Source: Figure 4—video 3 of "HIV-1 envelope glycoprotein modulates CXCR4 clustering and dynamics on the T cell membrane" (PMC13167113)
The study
The authors use single-particle tracking in TIRF microscopy, which lights only a thin layer (about 90 nm) next to the coverslip, to follow CXCR4 on living human T cells exposed to the chemokine CXCL12, HIV-1 gp120 or virus-like particles (VLPs).

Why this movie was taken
It is the gp120-VLP condition in a set of three, beside untreated cells and cells given VLPs without Env. The cells are Jurkat T cells with endogenous CD4 but no endogenous CXCR4, transiently transfected with CXCR4 R334X, a shortened natural mutant found in WHIM syndrome, fused to AcGFP (green). Each spot is one receptor or several together; spot brightness is used to estimate receptor number. Coverslips were coated with fibronectin plus VLPs carrying X4-tropic HIV-1 Env; the caption also says "steady state (FN)", which is unclear. Single panel, acquired and shown at 10.2 frames/s, no clock; many file frames are repeats. Scale bar 3 µm.

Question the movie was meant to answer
How do mutant receptor spots move, and how bright are they, on cells exposed to gp120 VLPs?

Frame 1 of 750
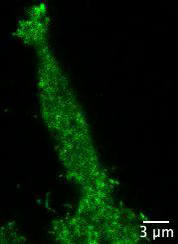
Each spot reports CXCR4 R334X-AcGFP, alone or grouped, in the membrane that a Jurkat T cell presses against the glass. CXCR4 is a seven-helix receptor that couples to Gi and normally guides T cells toward CXCL12. X4-tropic HIV-1 also uses it: gp120 binds CD4 first, changes shape, and can then engage CXCR4. In other work, ligand drives wild-type CXCR4 into larger, slower nanoclusters, while R334X, which lacks the last 19 residues of the tail and many phosphorylation sites, desensitizes and internalizes poorly and clusters weakly with CXCL12. Here the test is whether Env on VLPs, presented in many copies alongside CD4, can still group or slow the mutant.

The cell is already attached, so this is no pre-stimulation baseline. Its adhesive footprint is stretched over more than 25 µm, with a narrow neck leading to a ragged lobe at one end and a broad, irregular spread area at the other, which may include a neighbouring cell. Receptors cover nearly the whole contact as crowded, overlapping spots of uneven brightness, with brighter patches in the lobe and near the broad end. These could be clusters, folded membrane or closer contact. Isolated spots outside the footprint are probably protrusion tips or shed membrane. The VLPs and CD4 are unlabelled, and one frame cannot show mobility.

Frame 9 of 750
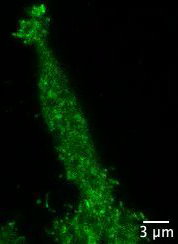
The receptors reshuffle within the membrane while the cell body holds still, which is what lateral diffusion in an adherent contact would give. In under a second, the footprint keeps its outline from lobe to broad end, yet most of the finest spots in the long middle are replaced. Wild-type CXCR4 on resting Jurkat cells diffuses at about 0.017 µm²/s (PMC9315926), so a receptor would move roughly 0.2 µm in this time, comparable to the gap between crowded spots. Photon noise and spots overlapping by chance probably add to the flicker, so a newly bright spot is not yet evidence of a new cluster.

Coarser patches, several tenths of a micrometre across, largely keep their places. Membrane relief or contact probably sets where receptors look brightest while single receptors move through. The bright tip of the lobe, the short projection beside the broad end, and the rod-like piece outside the cell persist too, probably as membrane anchored to the coating rather than gp120-trapped receptors. Neither slowing nor Env-driven clustering can be judged without tracks and the comparison cells.

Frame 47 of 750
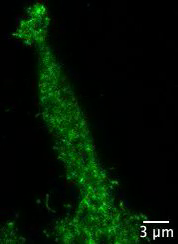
The mutant receptors keep redistributing within an adhesion that itself holds still, but one compact accumulation now builds up. On the smooth side, about two-thirds of the way from lobe to broad end, a spot grows over roughly 3 s from little above its surroundings to about 1.8 times their level, while most neighbours turn over. Receptors could be gathering at a bound VLP, a coated pit or a membrane fold, or the membrane there could be settling into the thin lit layer. Two broader patches about midway along the cell outlast the fine flicker, then become less distinct.

Near the broad end, an arch-shaped strand bordering a dim area stays in place although single spots along it change. At over 2 µm long it is more likely a fold or a strip of closer contact than receptors grouped by Env. The lobe tip, the side projection and the curved piece outside the cell keep their places too, which strengthens the idea of anchored membrane. If gp120 is holding some R334X receptors through CD4, it does not immobilize most of the visible pool, though slower diffusion could go unnoticed.

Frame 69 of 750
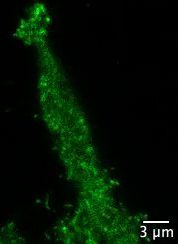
Most R334X receptors keep mixing within a stationary adhesion, while the compact spot on the smooth side becomes more pronounced. It keeps its place throughout this interval and reaches about twice the brightness of its surroundings, as its neighbours turn over. It could be receptors held by Env and CD4 on a bound VLP, a clathrin-coated pit, or a membrane fold or contact point; with VLPs unlabelled, these cannot be separated.

The bright arch around a dim area near the broad end also persists, as a fold or strip of close contact would, although its separate spots come and go. The lobe shows a few more distinct spots at its margin, and its smooth side begins to bulge slightly, perhaps from closer contact or spreading of its ragged membrane. One confined spot amid a mobile majority does not show that gp120 clusters the mutant.

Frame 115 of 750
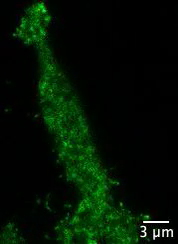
The receptor pool keeps mixing while the main body holds its shape, and the compact spot on the smooth side disperses. It is brightest at the start, then falls over about 2 s to a weak remnant, so it stood out for 5 to 6 s in all. A freely diffusing receptor would leave so small a spot in about a second, so something probably slowed or kept collecting receptors there. A completed coated pit is less likely, since in fibroblasts pits last about a minute (PMC2731173) and R334X internalizes poorly; a fold, a brief VLP contact or membrane moving in the lit layer remain possible.

Just past the neck, another compact spot stands out for about 2 s mid-interval and fades. The shoulder brightens repeatedly as its individual spots change, and the arch near the junction with the broad end persists. Receptors probably exchange through sites where membrane is folded or pressed closer to the coating. Nothing here shows Env building stable R334X clusters, but small or brief groupings would be missed at this crowding without tracks.

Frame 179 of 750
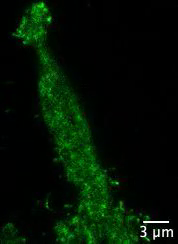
The mutant receptors still exchange across the main body, and one site gathers them for several seconds and then loses them. On the ragged side of the cell, just past midway from the lobe, a spot rises gradually to twice the brightness of its surroundings over about 4 s, then fades over roughly 2 s. So slow a rise is unlike chance overlap, and suggests receptors collecting at a shared feature such as a membrane fold, a coated pit or a bound VLP, or membrane settling into the thin lit layer. Stable gp120-held clustering would not disperse like this. A broader patch nearer the lobe, almost midway along the cell, also brightens in the second half.

The lobe's smooth side has spread outward by a few tenths of a micrometre, and receptors look sparser in its centre than at its beaded rim, where contact or folding is probably greater. At the junction with the broad end, the arch and the dim area inside it remain in place, so that relief is lasting.

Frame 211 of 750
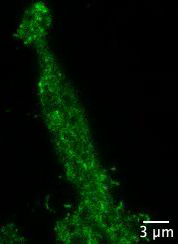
The R334X receptors keep exchanging within the main body, and the clearest differences are regional. Almost midway along the cell, a patch rich in receptors stays brighter than its surroundings throughout and is most distinct toward the end. It spans more than 1 µm, far wider than one VLP (roughly 0.1 µm), so closer membrane contact or folding is likelier than receptors held by a single particle; several bound particles cannot be excluded. The outer edge of the shoulder past the neck also stays bright.

At the junction with the broad end, the arch still borders dimmer membrane, which therefore probably sits slightly higher over the coating. The lobe remains spread toward its smooth side. Its beaded rim, which I read as a contact difference, does not hold: bright spots now lie in its interior too. None of this shows lasting Env-driven clustering.

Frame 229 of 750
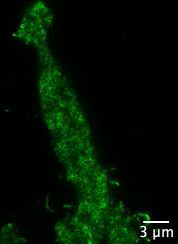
The R334X receptors keep mixing in the main body, while the steadier changes follow the cell's edges. At the far margin of the broad end, a loose row of spots becomes a continuous, bright arc in the second half of the interval and stays that way. Probably a thin membrane fold or curved process settled against the coating, bringing its receptors into the lit layer. Receptors flowing along an existing process could look similar, but an arc over 1 µm long is too extended for one bound VLP. The lobe has also reached its furthest spread toward the smooth side so far.

Where the body narrows toward the broad end, the ragged-side corner stays bright over the last few images, and a strip along the opposite margin brightens and then widens. The individual spots within them still change, which fits receptors moving through closely apposed membrane better than a fixed cluster. The wide patch almost midway along the cell breaks into several spots, yet its site stays brighter than its surroundings, as a lasting contact or fold would. Small gp120-held groups remain possible.

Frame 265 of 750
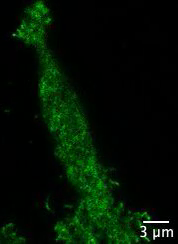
The R334X receptors keep exchanging within the main body, but some of their bright sites recur at the same places. Near the broad end, a spot about 1 µm inside the smooth margin stands out early, sinks into its surroundings mid-interval, then returns at the same position and stays through the last two images. The ragged-side corner also dims and partly recovers, so it was not as steady as I suggested. Repeated brightening in one place fits a lasting feature, perhaps a contact point, a membrane fold or a bound VLP, that receptors enter and leave. Small changes in membrane height over such a feature would look the same.

The shoulder past the neck briefly arranges its receptors in a ring over 1 µm wide, more likely membrane relief than a single VLP. The arc at the far margin keeps brightening and closes toward a loop about 1.5 µm across, then looks beaded, as the rim of a thin flap settling on the coating might. The lobe's smooth margin begins to draw back. Recurrence hints at local holding, but does not identify gp120 as its cause.

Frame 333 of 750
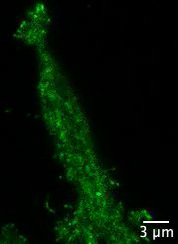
The R334X receptors still exchange through a stationary main body while two of the cell's edges reorganize. At the far margin of the broad end, the arc grows into a receptor-filled flap more than 2 µm wide with a bright rim, and a dim gap opens between it and the adjoining cell. A thin lamella has probably spread or settled on the coating there while membrane behind it lifted. The lobe's smooth margin meanwhile draws back by a few tenths of a micrometre, by retraction or lifting.

The site I thought might hold receptors near the broad end does not persist: its spot loses its distinct form early. A spot then flares roughly 1 µm nearer the lobe and fades, and another appears in the last image about 1 µm beyond the old site. These are probably separate, brief gatherings, since nothing links them as one moving cluster. The shoulder past the neck stays bright for most of the interval, and the membrane between it and the smooth margin remains dim, probably slightly lifted. Small or short-lived gp120-bound groups remain possible.

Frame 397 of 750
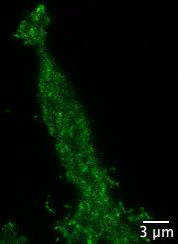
The R334X receptors keep mixing within the main body, and the bright spot that ended the last interval is short-lived. Brief flares follow elsewhere, first on the side projection. On the ragged side of the body, a compact spot holds for about 2 to 3 s and then spreads into a weak patch. Receptors meeting at a fold, pit or bound VLP could produce these, as could vesicles entering the lit layer.

The cell's thin edges change more. Along the ragged margin of the broad end, a sheet of membrane dims and hollows, leaving separate bright strands with gaps between them, while the slanted strand bordering the junction stays. The flap at the far margin thins until its bright rim stands apart from the membrane behind it. Both sheets are probably lifting or withdrawing in places while strips remain attached. The lobe stays smaller than before.

The dim membrane beside the shoulder partly refills, through settling or by receptors diffusing back. Most receptors are not held in stable clusters; small gp120-bound groups could still go unseen.

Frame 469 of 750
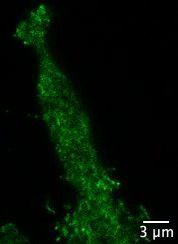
The R334X receptors still exchange within a stationary main body while the ragged margin of the broad end separates into distinct processes. The membrane that filled this margin is now mostly dark, and several short, receptor-bearing strands stand out across it, roughly radial to the cell. The outline has barely moved outward, so these are probably attached strips left as the sheet between them lifts or retracts, rather than new protrusions. The slanted strand at the junction remains beside them.

At the side projection near the broad end, the tip brightens late in the interval, and in the last few images a beaded patch more than 1 µm wide appears at its base. The projection and adjoining membrane have probably pressed closer to the coating. Receptors moving in from the cell body, or gathering over several bound VLPs, could look similar. Compact spots elsewhere flare and vanish within about a second, while the outer edge of the shoulder is bright early and then spreads into a diffuse patch. This favours membrane relief or contact over stable gp120-held clusters, though small groups remain possible.

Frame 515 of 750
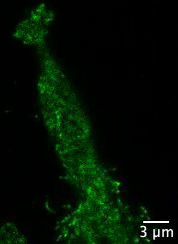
The R334X receptors keep exchanging while thin edges of the adhesion remodel. The beaded patch at the base of the side projection is soon lost, returns mid-interval as a curved band of changing shape, then fades. By the end the projection has a bright tip and a second knob beside it, separated from the body by a dimmer gap. Probably its membrane is folding and changing height over the coating; receptors moving along it could contribute, but a stable cluster over bound VLPs would not come and go like this.

At the other end, the lobe's upper margin moves a few tenths of a micrometre toward the smooth side, recovering about the spread it had before drawing back. The lobe therefore advances and withdraws, and only the main body has kept a fixed footprint. The neck becomes slightly dimmer, continuing a slow decline, so its membrane is probably lifting or narrowing. On the ragged margin of the broad end, the separate strands sharpen into finger-like processes. New bright spots at the junction with the broad end appear too briefly to show gp120-driven grouping.

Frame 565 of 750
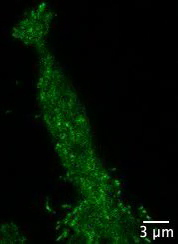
The R334X receptors keep mixing in the stationary main body, while the side projection goes on reshaping. Its bright tip fades, the patch behind it fills in, opens into a loop-like rim around a dimmer centre, then the tip brightens again before breaking into separate spots. That sequence fits a thin fold or ruffle rising and settling over the coating better than a fixed receptor cluster, though receptors moving along it may contribute.

Along the ragged margin of the broad end, the finger-like processes are now long and well separated, while a short rod outside them brightens and extends by about 0.4 µm. These are probably thin processes or retraction fibres still carrying receptors. The neck stays dim with no clear recovery, so the change there is not a brief height fluctuation. The lobe's notched outline fills in, probably through changed contact.

The bright spots that ended the last interval at the junction were brief. Several compact spots stand out in the middle of the body in the last image, too late to tell gp120-held groups from chance overlap.

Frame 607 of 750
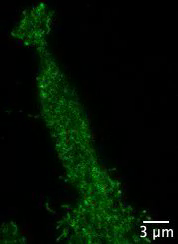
The R334X receptors keep mixing in the stationary main body, while the lobe's edge reorganizes. The compact mid-body spots from the last image are lost within about a second, so they were brief. One on the ragged margin, further toward the broad end, holds for about 2 s, weakens, and brightens again by the end, near the place where a compact spot gathered and dispersed some 20 s ago. A fold, contact point or bound VLP that receptors enter and leave could do this, as could a height change.

In the lobe, a curved strand forms along the smooth-side margin mid-interval and stays to the end, as the outline becomes notched again and dim gaps open inside. Its rim has probably folded or pressed closer while the interior lifts; over 1 µm long, the strand is too extended for one VLP. The side projection again shows a loop, sharpest mid-interval, then breaks into spots, supporting the ruffle reading. The finger-like processes on the broad end's ragged margin stay in place.

Outside the ragged margin, spots now line up between the cell and an isolated outlying spot, suggesting a thin membrane fibre. Stable gp120-driven clustering is still not evident.

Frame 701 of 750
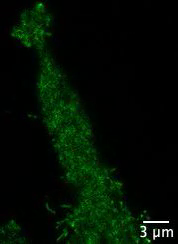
The R334X receptors keep mixing in the stationary main body, while the cell's edges change shape again. The curved strand on the lobe's smooth side breaks up, and where its lower end lay, a short receptor-bearing projection stands near the lobe's base by mid-interval and is still there, dimmer, at the end. The lobe has probably extended a small protrusion, or pressed an existing one into the lit layer; actin would normally drive such extension, but it is unlabelled here.

At the outer edge of the shoulder, a bright tip emerges just outside the previous outline, holds for about 5 s, and is lost well before the end. A short process touching down and lifting is likelier than a cluster within the flat membrane. The side projection near the broad end shows a rim, fills to a patch, dims, and ends as a beaded finger, again like a ruffle. Outside the ragged margin, the outermost spot fades while the pair near the cell brightens, leaving a continuous fibre there unproven. Most receptors still show no lasting gp120-held clustering, though small or brief groups would need tracks to detect.

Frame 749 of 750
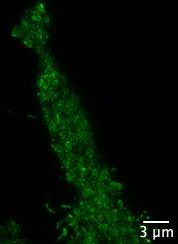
The R334X receptors are still exchanging within a stationary main body as the movie ends, while the cell's thin edges keep remodelling. The short protrusion near the lobe's base is gone by the last image, so it probably retracted or lifted out of the lit layer. The side projection first shows a bright strand bordering dimmer membrane, then fills into a blunt finger, again like a ruffle settling on the coating. The finger-like processes on the broad end's ragged margin remain.

Receptors brighten along the shoulder past the neck late in the interval and end in a ring-like patch over 1 µm wide, too wide for one VLP and at a site that has brightened repeatedly, which favours membrane relief or contact. Of the compact spots in the body, one near the broad end lasts only about a second, whereas one beside the dim membrane past the shoulder stays bright for the last 3 s.

Overall, this cell shows a mostly mobile mutant pool moving over a lasting coarse pattern, with compact holds that last seconds rather than the whole movie. Whether gp120 slows the receptors or slightly enlarges their groups needs tracks, spot intensities and the comparison cells.

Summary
CXCR4 R334X-AcGFP reports mutant receptors in the T cell membrane close to the coated glass. Env on VLPs could engage them through CD4, but CD4 and the VLPs are unlabelled. At the file rate the movie lasts about 73 s.

From the first second, most of the fine receptor pattern is replaced while the main body holds still, as expected of a mostly mobile pool, although noise and overlap add to the flicker. A coarser pattern persists: the shoulder past the neck, a patch almost midway along the cell and, for about 30 s, an arch near the broad end. These are probably folds or closer contact. Compact spots gather and disperse over seconds: one on the smooth side grew from about 2 s, peaked near 7 s and was weak by 9 s; one on the ragged side peaked near 15 s and was gone by 18 s.

The thin edges remodel throughout. The lobe spreads until about 22 s, draws back by 33 s and spreads again from about 45 s. A flap forms at the broad end's far margin, is brightest near 30 s and then thins. From about 35 s the broad end's ragged margin splits into finger-like processes that remain. The side projection broadens and ruffles from about 45 s, and a short lobe protrusion stands from about 61 to 70 s. The neck dims gradually. The body loses about a fifth of its signal, probably mainly from bleaching.

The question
The movie answers it partly, and only qualitatively. Most R334X receptors appear to keep exchanging, and no compact spot in the body lasts through the movie. Temporary holds occur near frames 33–85 and 133–175, and the longest-lasting bright site, within the shoulder, stood out for about 16 s. By the same measure, the longest sites lasted about 16 s in the untreated R334X cell and 14 s in the Env-free VLP cell, whereas a wild-type CXCR4 cell on gp120 VLPs kept one for about 46 s. With one cell each this is only a hint that Env does not build lasting R334X clusters. Holds could be VLPs, coated pits, folds or vesicles. Crowding and bleaching prevent reading receptor number per spot by eye, and slower diffusion or small gp120-bound groups could go unnoticed. Tracks and calibrated intensities from many cells are needed.

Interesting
1. The shoulder past the neck and the patch almost midway along the cell are recurrently receptor-rich (for example frames 211, 301 and 749 for the shoulder, 1, 211 and 341 for the patch). Coarse bright sites keep their places while fine spots turn over. This cell's pattern is steadier than in the control R334X cells, but those cells also change shape more, so Env need not be the cause. A membrane dye imaged alongside CXCR4, with labelled VLPs, would separate membrane height from receptor enrichment.

2. The side projection stays a thin finger until about frame 430, then becomes a broader, blunt one through loops and patches, shortly after the ragged margin of the broad end starts to split into fingers. Ruffling and partial retraction are likely, but a response to Env is a guess. Labelled F-actin, Arp2/3 inhibition and Env-free VLPs would test both.

3. Receptor-bearing membrane lies outside the main footprint. The rod-like piece near the broad end becomes curved yet stays in place, while a second short rod lengthens by about 0.4 µm after frame 500. They could be retraction fibres, processes or shed membrane. I am confident of their persistence, not their identity. A membrane dye with electron microscopy of the same cell would show whether they are connected, and labelled VLPs whether they hold particles.

